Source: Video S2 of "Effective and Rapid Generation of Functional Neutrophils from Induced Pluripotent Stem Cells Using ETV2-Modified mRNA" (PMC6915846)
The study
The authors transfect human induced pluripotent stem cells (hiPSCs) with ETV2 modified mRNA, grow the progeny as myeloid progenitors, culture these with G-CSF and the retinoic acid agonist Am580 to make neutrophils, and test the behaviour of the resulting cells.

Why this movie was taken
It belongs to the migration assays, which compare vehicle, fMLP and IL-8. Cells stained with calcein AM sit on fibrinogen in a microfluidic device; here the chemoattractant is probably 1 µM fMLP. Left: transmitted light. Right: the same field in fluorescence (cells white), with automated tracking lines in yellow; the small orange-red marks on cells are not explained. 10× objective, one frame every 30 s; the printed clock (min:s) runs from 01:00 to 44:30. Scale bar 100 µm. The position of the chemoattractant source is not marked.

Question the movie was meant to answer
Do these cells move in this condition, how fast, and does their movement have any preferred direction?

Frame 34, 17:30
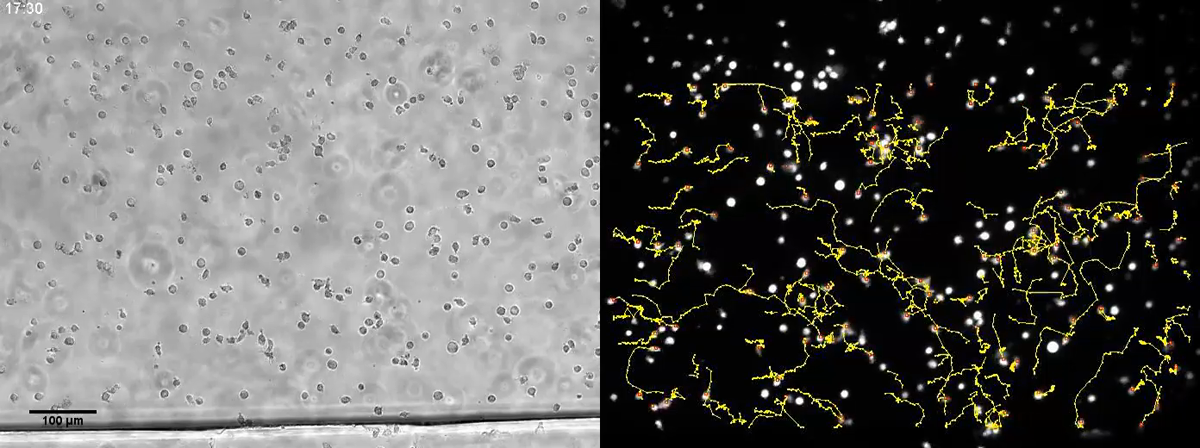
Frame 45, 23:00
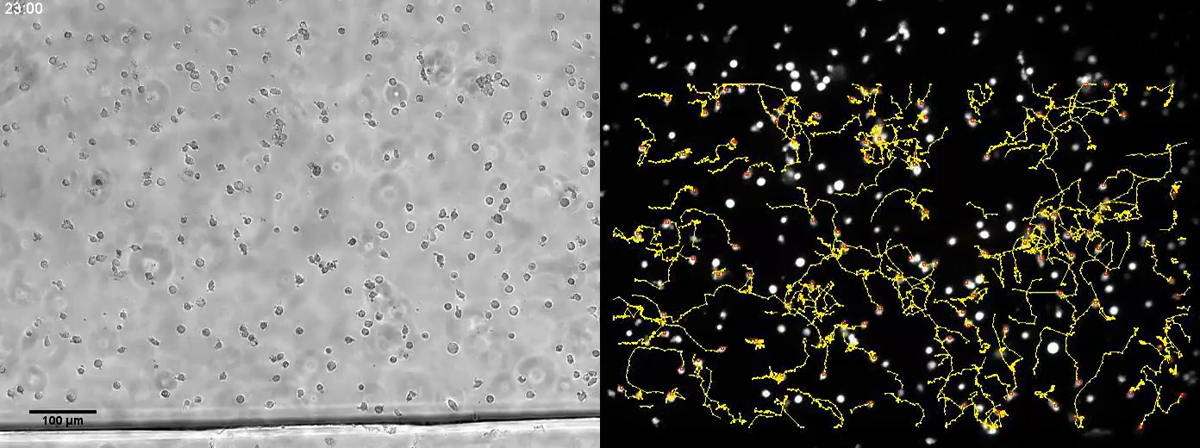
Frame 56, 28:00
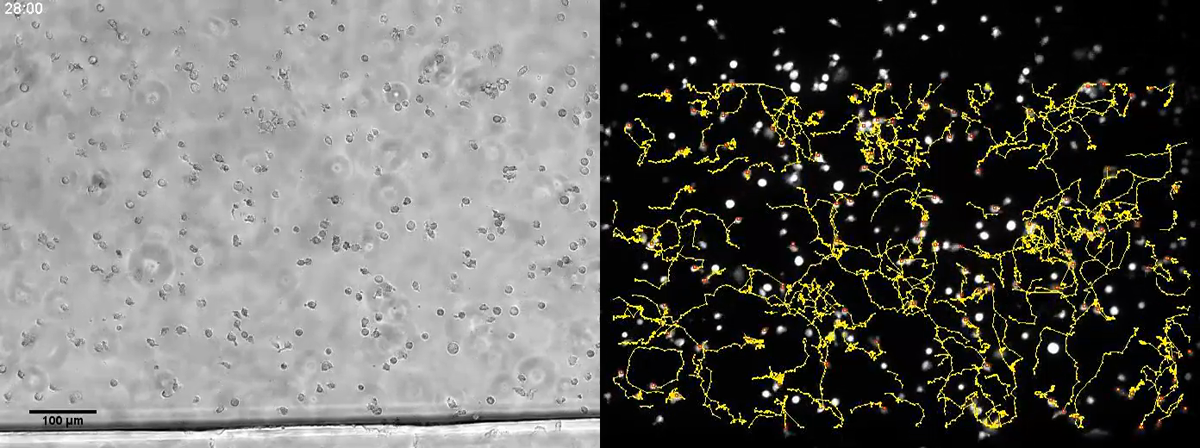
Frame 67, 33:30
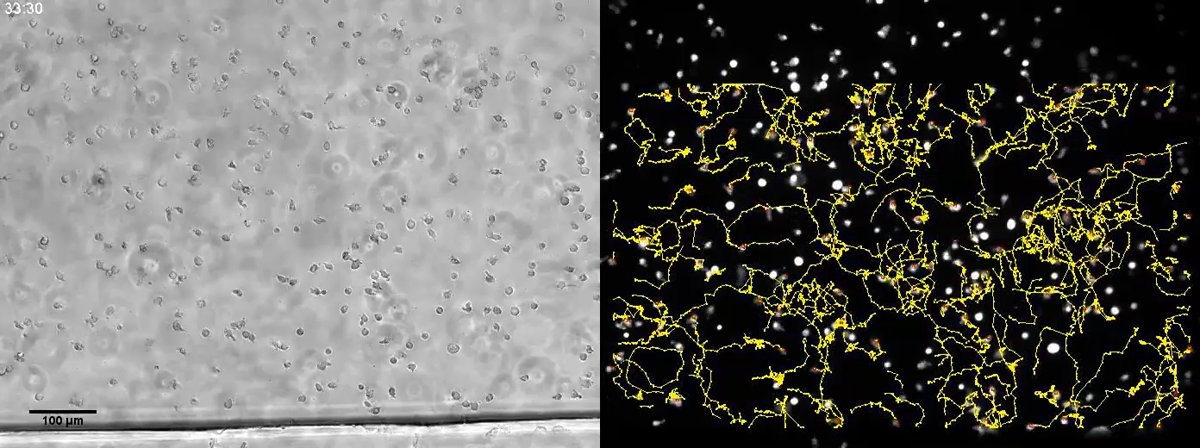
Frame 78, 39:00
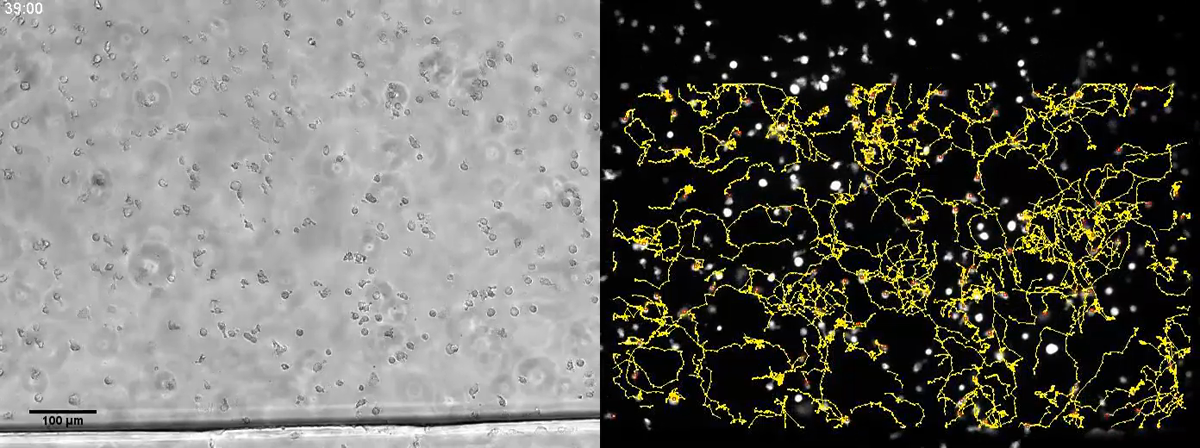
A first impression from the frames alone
The clump and the later knot may be one loose cluster travelling along the wall. The notes treat the 23:00 clump and the 30:00 knot as separate gatherings. On the close-ups, the bright packed body seen at 21:00-22:00, the clump at 23:00-26:30, the string at 28:00-29:00, the elongated knot at 30:30-33:00 and the pair left at 33:30 form a nearly continuous series. Their centre shifts along the wall by very roughly 50-60 µm in about 12 min (eye estimate), toward the fixed round cells, at a slower pace than single runs. A cluster that moves while its members rearrange would imply mechanical coupling or a moving shared signal, not a fixed attractor. Membership turnover and chance succession of unrelated groups remain possible.

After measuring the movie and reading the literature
Moving neutrophil clump breaks up and re-forms elsewhere
In the one event followed, a clump of about six or seven stem-cell-derived neutrophils broke into separate parties and only two or three of its cells joined a new group around a slow neighbouring cell, so it did not travel as one cluster.

Human neutrophils made from stem cells crawl over fibrinogen in an fMLP chamber; Fig. 4A identifies the movie. The first reader proposed that a clump at 23:00 and a knot at 30:00 are one loose cluster travelling along the wall. No adhesion or signal was imaged or blocked, so causes remain untested; what can be tested is whether the cells are the same.

The appearance is real. A packed group can be followed through frames 41-67, and its centre ends 45 um away, 43 um of it along the wall. Camera drift cannot account for this.

Followed by hand, the cells tell a different story. At 25:30 the clump holds six or seven. Over the next two minutes two leave together down-left, one goes up-left, and two or three remain. These touch a dark, calcein-bright cell that had stood nearly still outside the clump. Another cell arrives from the right and one from the left. The 30:30 knot thus keeps two or three of the six or seven. Identities inside the clump are partly ambiguous, and this is a single event.

The path is not steady: it runs away from the wall, sideways during the handover, then back. Nor is it slow: single cells cover a median 17 um net in 12 min.

Some measurements favour interaction. Clumps are more numerous than a density-matched null allows (5.9 against 1.8 per frame), although seeding contributes, since frame 1 already shows it. Before splitting, the clump approached the slow cell from 61 to 36 um. Its 22 um shift in 3.5 min is rare for six random cells (P = 0.0018). Yet that window was picked afterwards: across the field 16 of 46 clumps shift as much, a fraction not clearly above independent walkers (0.35 against 0.20, P = 0.10), though their number is higher because clumps are more common. IL-8 gives 7 of 18 (P = 0.05). The vehicle movie is too sparse to compare.

The searched text, Fig. 4 and both supplementary PDFs report only speed and chemotactic index. Transient clusters that form and dissolve, and swarms starting at a slow rounded cell, are known in zebrafish (PMC8298094); movement in and out of swarms is known in vitro (PMC7804120). I judge this one event an ordinary break-up and re-gathering, about 80% likely.

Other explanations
(a) One coupled cluster travelling through the whole interval: for - nearly continuous packed body, 2-3 shared cells; against - three-way split, most of 6-7 members leave. About 4%.
(b) Brief coordinated drift in leg 1 only (frames 43-51, about 22 um in 3.5 min, no clear membership change): for - six random motile cells do this with P = 0.0018, four with 0.016; cells closer than 25 um share direction slightly more than distant ones (cosine 0.28 vs 0.18). Against - picked afterwards; after scanning the whole field, 16 of 46 clumps do as much and the fraction does not clearly exceed the walker null (P = 0.10; IL-8 7 of 18, P = 0.05); five-minute P for six cells is 0.017; pairs are not independent. About 12% that it is more than chance; compatible with the best explanation.
(c) Independent walkers with no interaction at all: for - linked-chain drift 1.87 um/min lies inside the null (mean maximum 2.9, highest 6.0), fraction test above; against - more and longer-lived clumps than the null, though static and seeded groups contribute. About 15%; differs from the best explanation only in whether cells interact.
(d) D, or a signal near it, as attractor: for - clump-to-D distance falls 61, 36, 13, 8 um and leg 1 points within 30 degrees of D, newcomers arrive from both sides; against - most clump cells leave just when near D; distance fell partly through membership change; one event. Untested; about 15%, compatible with the best explanation.
(e) Camera drift or artefact: excluded by a check and immobile neighbours.

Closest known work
Nearest: PMC8298094 (opened, passages): zebrafish wound neutrophils form short-lived clusters that form and dissipate several times (14% of larvae); persistent swarms start around one rounded non-motile pioneer. Same: transient clusters, re-gathering near a slow cell. Differs: wounded tissue, longer times. Left as new: only the setting (hiPSC-derived cells on fibrinogen with fMLP) and one hand-followed handover.
PMC7804120 (opened, passages): dHL-60 cells migrate in and out of swarms in vitro; differs in having fixed zymosan targets.
PMC7372224 (opened, passages): contact with clustering cells triggers calcium and LTB4-linked signals in wounds; not measured here.
PMC10777075 (opened, passages): on-chip swarming; cites moving clusters of malignant lymphocytes (Malet-Engra 2015), which I did not find.
PMC4930173 (abstract only): theory of cluster guidance by co-attraction.

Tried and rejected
A first peak detector counted background texture and was replaced by edge-based segmentation. Automated chain linking followed the group from frame 40 to 88 as one object; it links by proximity only, so hand-following overrode it. The tracking overlay jumps between touching cells and was not used for identity inside clumps. The low P of the random-group test was discounted after the field-wide scan. Vehicle comparison rejected: too sparse. k-means splitting of touching or elongated cells may inflate real cluster sizes. Not possible here: adhesion or BLT1 blocking, blinded second tracking.

